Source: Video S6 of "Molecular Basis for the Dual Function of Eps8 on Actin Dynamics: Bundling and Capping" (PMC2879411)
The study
The authors ask which parts of the C-terminal actin-binding region of Eps8 (residues 648–821) act on filament barbed ends (capping) and which cross-link filaments (bundling), using point mutants in purified-protein assays, cells and worms.

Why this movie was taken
It is one of a set comparing capping proteins and Eps8 variants in a cell-free motility assay. Polystyrene beads 2 µm across, coated with N-WASP, sit in a medium of 7 µM F-actin, 10 µM ADF, 2.4 µM profilin and 100 nM Arp2/3 complex. Here the added protein is the Eps8 ΔcapΔbund mutant (10 µM), mutated in both helix H1 and the Villin-like motif. Phase contrast, 20× objective, single panel, no fluorescent marker. Beads were incubated at least 30 min before recording. The paper states one image every 30 s for 20 min, but this file has only 16 frames, so the frame interval is uncertain. No scale bar or clock is visible.

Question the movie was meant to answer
In this mixture, what does the actin around an N-WASP-coated bead do over time, and does the bead move?

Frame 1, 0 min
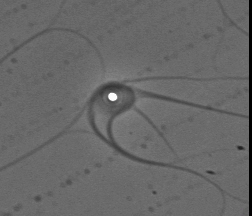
This is actin-based motility rebuilt from purified proteins. N-WASP on the bead activates Arp2/3, which branches new filaments off existing ones at the surface. Profilin-actin feeds their barbed ends, and ADF speeds pointed-end disassembly to replenish monomer. In such assays, a capping protein normally stops older barbed ends, so growth concentrates on new, short branches at the bead and a dense network breaks symmetry into a propulsive comet tail. The Eps8 mutant here is altered in both the capping and bundling regions, so the test is whether it can still support that organisation.

After at least 30 min of incubation, the bead has clearly nucleated actin: a phase-dense shell surrounds it, and several long cables run from the shell in different directions, many beyond the field. Their length suggests barbed ends that kept elongating uncapped. The thickest cable has two roots on opposite sides of the shell that merge away from the bead, unlike a single compact comet. Cables thick enough to see must contain many filaments. They need no working Eps8 bundler: the paper's companion movie without any capping protein shows similar cables, and in another N-WASP motility assay bundles formed without dedicated cross-linkers, mainly through magnesium ions (PMC3281059). Opposing cables could balance forces on the bead, but one frame cannot show whether it moves.

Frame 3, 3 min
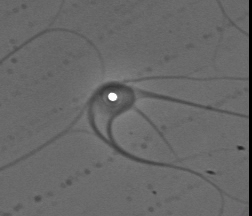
The bead does not propel itself over this interval: it stays in place, and the actin shell neither thickens visibly nor breaks open into a comet. In comparable assays with an active capping protein, beads typically move on the order of a micrometre per minute, so a true 3 min should give an obvious displacement. The first image of this file is stored twice, though, so the real interval may be a single exposure step and the stall is only a first hint.

The main cables keep their roots, thickness and curvature, with only slight sideways shifts in some thin branches, probably from thermal bending or slow relaxation. No cable visibly buckles or lengthens, so their length records growth before filming rather than demonstrating rapid elongation now. Probably, without effective capping, the many free barbed ends in the medium consume profilin-actin and hold monomer low, leaving little net assembly at the bead; capping barbed ends does raise the polymerizable monomer pool in bulk assays (PMC5505869). Balanced turnover would look equally static in phase contrast, and tethering by cables on several sides could also help hold the bead.

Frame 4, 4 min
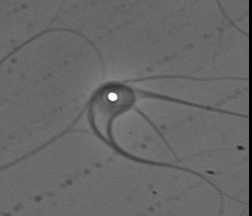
The bead and its actin remain essentially stalled, with no displacement, shell rupture or comet formation over this further minute. The fork where the two roots of the thickest cable merge keeps its distance from the shell, and the cable's bends stay put. If filaments were adding subunits at the bead surface and being pushed outward, those landmarks should drift away from the bead. Their stability therefore weakens the idea of balanced turnover, at least for brisk assembly at the bead; slow turnover, or exchange elsewhere along the cables, would still go unseen.

The cables rooted in the shell hold still along most of their length, the thin one leaving the top of the shell included. Only thin actin far from the bead creeps, by a small fraction of a bead diameter: the distal fork of the thickest cable continues the slight shift it began over the previous interval, and a faint looped branch moves too. Thermal bending or slow drift of the medium could do this. No cable visibly buckles or straightens as if loaded by a pushing bead, so weak propulsion, probably from monomer-limited growth at the surface, seems likelier than strong thrust held back by tethers.

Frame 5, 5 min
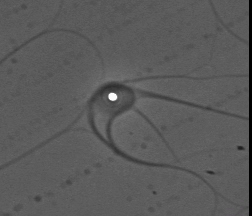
The bead still gains no net propulsion: it holds its place inside an unchanged shell, and the fork where the two roots of the thick cable merge stays at nearly the same distance, again arguing against brisk insertion of actin at the N-WASP surface.

The visible change is in the surrounding actin, which starts to move. The distal fork of the thick cable, a thin looped branch and a separate cable that does not visibly join the bead all shift the same way, the separate cable by about a bead diameter, while nearby particles stay put, so this is not stage drift. The cable running outward on the opposite side of the bead also shifts slightly, in keeping with the same direction. Independent thermal bending would not readily align these movements. More likely, local flow or slow relaxation of the entangled filament medium carries them together; with no myosin listed, motor-driven contraction is unlikely. The thick cable just beyond its merger yields by a small fraction of a bead diameter, but the shell and bead do not, perhaps because the thicker bundles are stiff or the bead is held in place.

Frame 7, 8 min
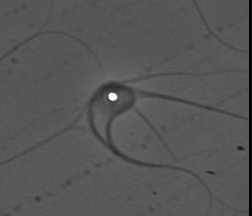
The N-WASP bead remains stalled within an unchanged shell, and the root merger of its thickest cable shifts only by a small fraction of a bead diameter, so there is again no sign of brisk insertion at the surface. Meanwhile the surrounding actin keeps shifting steadily. The distal fork and the separate cable continue in the same direction as before, and the arched cable on the opposite side of the bead now moves that way too, so it is moving away from the bead.

The actin is therefore being carried past the bead rather than drawn in, which argues further against contraction. Slow flow or relaxation of the filament medium is the likely cause, with the stationary particles probably stuck to the glass. The separate cable moves most, nearly two bead diameters, while attached ones move little near their roots, as expected if the bead or shell anchors them. A thin side branch also joins its cable slightly closer to the shell, perhaps by zippering, but passive bending could do the same.

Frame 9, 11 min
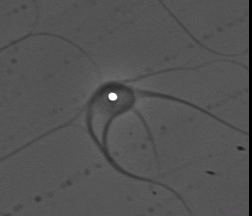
The N-WASP bead still fails to propel itself and its actin shell stays closed, but the passive motion of the surrounding actin now clearly swings the cable roots. The whole network has continued past the bead in the same direction as before. The merger of the thickest cable's two roots, which had only crept until now, swings sideways by about 10 degrees and also moves outward by nearly half a bead diameter. That is mostly pivoting. The outward part could come from the two roots peeling apart under sideways load, from stretching of the shell, or from slow insertion of actin at the surface; it pushes nothing, since the bead stays where it is.

The cables on the upstream side change shape as their far parts are carried along. The thick cable opposite the arched one goes from nearly straight to bowed, and the thin one below it bends near its root without clearly lengthening. Probably, the moving medium loads cables held at one end by the bead-attached shell, bending and perhaps compressing them. The bead does not yield, so it may be held to the glass or through its shell. Slow elongation farther out cannot be excluded, because the cables leave the field.

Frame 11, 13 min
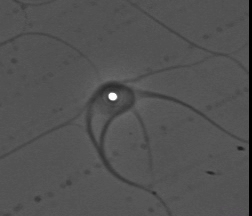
The N-WASP bead still generates no net propulsion, and its actin shell stays closed while the surrounding actin continues past it. The thickest cable's root merger pivots a little further at almost the same distance from the bead, so again there is no sign of fast insertion at the surface. Cables on both sides shift as expected for one common sideways transport. The far part of the thick cable now overlies a particle that has not moved, supporting the idea that such particles are stuck to the glass.

The transport also brings actin structures together. The previously separate cable meets the thin cable running from the top of the shell, and their two near-touching arcs become an X-shaped junction. They may be adhering over a short stretch through crowding or residual cross-linking, but cables crossing at different heights would look the same. If real, this contact would form larger bundles without new growth, a caution against reading bundle thickness as local assembly.

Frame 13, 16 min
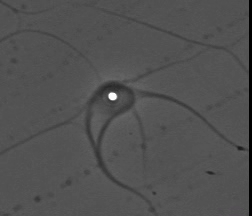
The N-WASP bead still produces no net thrust. Its shell stays closed, and the thickest cable's root merger pivots slightly further at about the same distance from the bead, so fast insertion at the surface remains unsupported. The thick cable has swept clear of the particle it overlay, and the cable on the opposite side now reaches another that has not moved. This strengthens the view that the actin medium is carried past particles stuck to the glass.

The formerly separate cable shows how load may spread. Its far part swings about twice as far as its junction with the bead-rooted thin cable, which moves by about one bead diameter while keeping its distance from the shell and bends more sharply. The two cables also run together over a short stretch rather than crossing at a point. The contact has persisted, so adhesion now seems likelier than chance overlap, perhaps tethering this cable to the shell, although different heights remain possible.

Overall, the mutant mixture has sustained long cables without visible propulsion, as expected if barbed ends are poorly capped; this movie alone cannot prove that cause.

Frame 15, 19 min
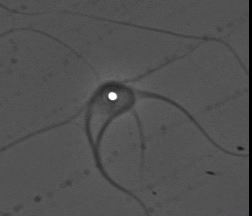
The N-WASP bead ends this interval as stalled as before, still in its closed shell, with no comet. The thickest cable's root merger remains about the same distance from the bead, so fast insertion at the surface is still not evident.

The actin medium keeps moving past the bead. The opposite cable clears the particle it overlay and deepens into an S-bend while its root stays fixed. This suggests lengthwise compression between the moving medium and the anchored shell. The added contour could have been carried in from outside the field, although slow elongation of a constrained cable would also make it buckle.

The junction with the thin bead-rooted cable swings sideways while staying nearly the same distance from the shell, and the longer cable straightens on its downstream side. This strengthens the case for an adhesive tether, probably through entanglement or residual cross-linking. These loads bend cables without dislodging the bead, so stillness alone cannot exclude weak thrust on a bead that may be stuck.

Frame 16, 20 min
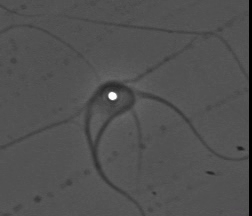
The N-WASP bead ends the recording without having propelled itself, and its actin shell never breaks open into a comet. The root merger of the thickest cable swings a little further sideways at nearly the same distance from the bead, so this last interval also shows no brisk insertion at the surface.

Transport past the bead continues. The thin cable below the shell slides off a particle that stays put. The cable with the S-bend deepens its bend while its root holds, as expected if the moving medium pushes it toward an anchored shell, although elongation could add contour. The cross-linked-looking junction pivots again at about constant distance from the shell, and its bead-rooted cable straightens, supporting a tether under tension.

Overall, this mutant mixture maintains long cables but no visible motility. The paper's companion movies point to lost capping: beads without a capper, or with the Δcap mutant, also sit still among long cables, whereas gelsolin, wild-type Eps8 and the Δbund mutant, which keeps capping, give comet tails and obvious travel. Dispersed growth from poorly capped barbed ends probably explains this. A stuck bead remains possible but less likely, because each movie shows only one.

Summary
N-WASP on the bead activates Arp2/3, which nucleates branched actin at the surface. Profilin-actin elongates barbed ends, while ADF speeds pointed-end disassembly. In comparable assays, capping proteins limit competing growth elsewhere and raise the monomer available to the remaining barbed ends (PMC5505869), so assembly at the bead can drive a comet tail. Here, at 0 min (after at least 30 min of incubation), the bead already carries a phase-dense actin shell with long cables leaving in several directions. Through 4 min, bead, shell and thick cables are nearly static. From about 5 min the outlying actin moves past the bead, while particles probably stuck to the glass stay put. By 11 min this motion has pivoted the two-rooted cable and bowed the thick upstream cable. By 13 min a separate cable has met a bead-rooted one, and the contact persists to 20 min, when the upstream cable is S-bent. The shell never opens into a comet. Poor capping probably lets growth disperse over many barbed ends and keeps monomer low.

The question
The bead does not propel itself: it shifts by only about a tenth of its diameter. Its actin remains a closed shell with long cables that mainly bend, pivot and drift; no comet forms. The 0 and 20 min frames answer this clearly, with 4, 11 and 16 min showing that the moving actin does not carry the bead along. The two-root merger swings by about 20 degrees and ends about one bead diameter farther out, mostly gained by 11 min. That excludes brisk surface assembly but allows slow insertion, or roots peeling apart under load. The movie alone does not say why the bead stalls, but the paper's companion movies do much of that work. Beads without a capper or with the Δcap mutant also stay put among long cables, while those with gelsolin, wild-type Eps8 or the Δbund mutant travel roughly 6 to 24 bead widths with comet tails. Loss of capping is therefore the likely cause, rather than loss of bundling. Each movie shows one bead, so a bead stuck to the glass is not ruled out. The frame interval is uncertain (16 frames, the first stored twice, where a 30 s interval over 20 min would give about 40); this affects rates, not the qualitative result.

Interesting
1. Thick cables persist although bundling is mutated. Similar cables form in the companion movie with no capping protein, so the mutant's residual cross-linking is not required. In another N-WASP assay, bundles without dedicated cross-linkers formed mainly through magnesium ions, with crowding contributing (PMC3281059). Varying magnesium and crowding agents in this medium, and imaging cables by electron microscopy, would test that here.

2. The upstream cable bows by 11 min and is S-bent by 20 min, with its root fixed and roughly a fifth more contour inside the field. Compression between the moving medium and an anchored shell seems likelier than elongation, with moderate confidence. A late pulse of labelled actin, or photobleached marks, would separate added subunits from transported contour. Controlled bending could test how tightly its filaments are coupled.

3. The cable junction persists from 13 to 20 min at a constant distance from the shell, and its bead-rooted arm straightens, suggesting that cables can join and transmit tension without new growth. I am moderately confident in adhesion, less so in its mechanism. Confocal imaging would exclude overlap at different heights. Cutting one arm with a laser should make the junction recoil if it bears tension.

